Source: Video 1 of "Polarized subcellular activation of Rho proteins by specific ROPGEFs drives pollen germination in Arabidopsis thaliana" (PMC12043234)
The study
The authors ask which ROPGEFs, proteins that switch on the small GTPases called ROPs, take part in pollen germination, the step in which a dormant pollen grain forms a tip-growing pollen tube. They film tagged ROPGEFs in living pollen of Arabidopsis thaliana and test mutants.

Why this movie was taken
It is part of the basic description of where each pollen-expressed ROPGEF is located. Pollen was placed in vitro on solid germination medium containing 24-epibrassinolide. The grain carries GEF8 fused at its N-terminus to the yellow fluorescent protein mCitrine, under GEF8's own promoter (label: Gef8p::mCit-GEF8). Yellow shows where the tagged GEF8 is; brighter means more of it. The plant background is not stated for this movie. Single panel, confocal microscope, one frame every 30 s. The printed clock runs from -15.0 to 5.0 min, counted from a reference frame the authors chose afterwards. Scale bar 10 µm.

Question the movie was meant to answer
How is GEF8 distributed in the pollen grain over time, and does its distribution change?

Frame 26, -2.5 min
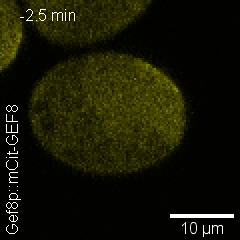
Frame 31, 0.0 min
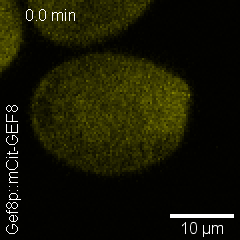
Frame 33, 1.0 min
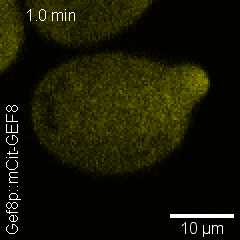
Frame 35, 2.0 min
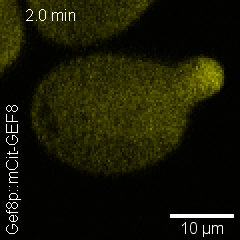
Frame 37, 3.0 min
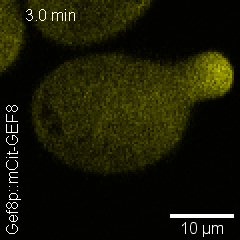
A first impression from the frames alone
GEF8 leaves the membrane just before emergence and forms no resolved cap on the growing tube. Seen: the second arc at -2.5 min is halved by -2.0 min and undetectable by -1.0 min. The bulge steps out at 0.0 min without a bright rim, and later GEF8 fills the dome cytoplasm. A protein expected to switch on ROP at the membrane is least visible there when the wall yields. Inference: GEF8 may set up the site and hand over to another ROPGEF, or its release may be part of the switch from site selection to growth. A thin rim could be hidden by bright cytoplasm in the dome, but less easily at -1.0 min.

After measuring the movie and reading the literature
Pollen GEF8 fades from membrane before tube emerges
In the one GEF8 pollen grain filmed, this ROP-activating protein briefly lines the cell edge near the future exit site, has faded from it about one minute before the tube emerges, and then fills the young tube; the paper already reports and plots the fading, its cause is untested, and a thin membrane cap on the young tube cannot be excluded.

Tests first. The claim that the growing tube has no GEF8 cap needed a sensitivity test, and that test came out weak: an artificial weak cap hardly changes the measure. The claims about cause (a release switch, or hand-over to another GEF) need two-colour imaging or forced retention, which cannot be done here. They are untested.

What is seen: a pollen grain must choose where its tube breaks out, and GEF8, which switches on ROP GTPases, lines the edge near that place for short periods. In 1 of 1 GEF8 grain there is a strong arc at -14 to -13.5 min (edge/cytoplasm 1.44), a trough near 0.8, and a weak second arc at -3.0 to -2.5 min (1.05-1.07) that halves by -2.0 and is at background by -1.0. Artificial arcs of either strength were recovered at -1.0 to 0.0 min, so the absence is meaningful in this optical section. Bleaching and gross defocus do not explain it. In the exit sector itself the second arc is clear in one frame only.

The tube tip shows a plateau, not an edge peak. Against that, the tip ratio rises from about 0.7 to 0.9 at +0.5 to +1.0 min before falling, so an early weak cap is possible.

Across movies, one grain each, the arc is lost before emergence in 2 of 3 polarising GEFs (GEF8, GEF9); GEF11 keeps one until about 0 min. The active-ROP marker CRIB4 keeps its edge signal to +0.5 to +1.0 min in its movie, but the paper found continuous persistence in only 4 of 12 grains. GEF12, which makes no arc, brightens its dome to 1.22-1.56 times the grain centre, against 1.31-1.74 for GEF8. The ranges overlap, yet the paper's GEF8 mean exceeds GEF12 after emergence and GEF9 has a compact tip spot, so generic filling is not the whole story.

The paper already reports the loss: transient accumulations, lost after several minutes, GEF8 and GEF9 less polar in the last 3 min than GEF11; the mean of 22 grains at GEF12 level at time 0, with at least one trace going the other way; kymographs of this grain marking both arcs.

Of the first reader's inferences, 'GEF8 sets up the site and need not stay' fits. 'Release is part of the switch' is poorly supported: timing varies, and GEF12 with the GEF8 C-terminus stays enriched on average through time 0 yet partly rescues gef8. Hand-over to GEF11 matches the mean order, but GEF11 is not required.

What is left as new is small: whether the rise after emergence is membrane or cytoplasm, which the authors' 15 x 5 um box cannot tell.

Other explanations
1) Release is a causal part of the switch to growth: about 0.08. For: timing in 1 grain. Against: variable timing; GEF12 carrying the GEF8 C-terminus stays on average ~1.2 through 0 min (n=13, S6E) and partly rescues gef8 germination. Test needed, not possible here: holding GEF8 at the membrane.
2) Hand-over to another GEF: about 0.1. For: mean peaks GEF8 -11.5, GEF9 -6.0, GEF11 -3.0 min; GEF11 arc to about 0 min (1 grain). Against: gef11 mutants germinate normally and gef11 rescues gef8 or gef9; GEF8 and GEF9 accumulate together in two colours. Test needed, not possible here: GEF8 with GEF11 in one grain through emergence.
3) Hidden or out-of-plane membrane GEF8: about 0.3 for the dome (spike-in insensitive, early tip rise), about 0.1 at -1.0 min (in-plane arc would be seen; a single section cannot exclude one above or below).
4) Bleaching or gross defocus: about 0.02.

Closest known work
Nearest: PMC12043234, the source paper (opened): same event, same grain, n=22; what is left is only whether the rise after emergence is membrane or cytoplasm. PMC4404733 (opened, keyword passages): ARO1-GFP vesicles accumulate transiently under the future germination site 3-20 min before germination, then gather in the bulge; similar pattern, different protein. PMC6473103 (opened, passages): moss ROP-GEF4 at near-endogenous level sits on a small apical membrane domain during tip growth, and it cites overexpressed Arabidopsis GEFs at tobacco tube tips; contrasts with no resolved cap here. PMC3871813 (opened, passages): PRK2 interacts with RopGEF12 at membranes; no germination timing. GEF3/GEF4 succession in root hairs is cited in the source; original not found and not opened. PMC5225640 (SEC3A marks the germination site): abstract only.

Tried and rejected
Polar kymograph: found the arcs but blurred the exit sector; replaced by contour-normal profiles. Null side after -5 min rejected as a control (vacuole-like zone); the site's own trough and spike-ins used. Automated rim measure in GEF12 (values up to 2.2 near 0 min beside a touching grain) and ROP1 (noise) not used; spurious far-side bands in GEF9 and CRIB4 ignored; the GEF11 outline merges with a neighbour in some frames, so its arc was checked by eye. Bleaching and gross defocus rejected. Dome/grain ratios are crude: one grain each, unequal dome size and grain centre; the GEF9 whole-dome ratio is only 0.91-1.09 although its interior is 1.34-1.66. Tests that could not be run: second GEF8 movie, z-stack, cytosolic marker, two-colour imaging, forced membrane retention.

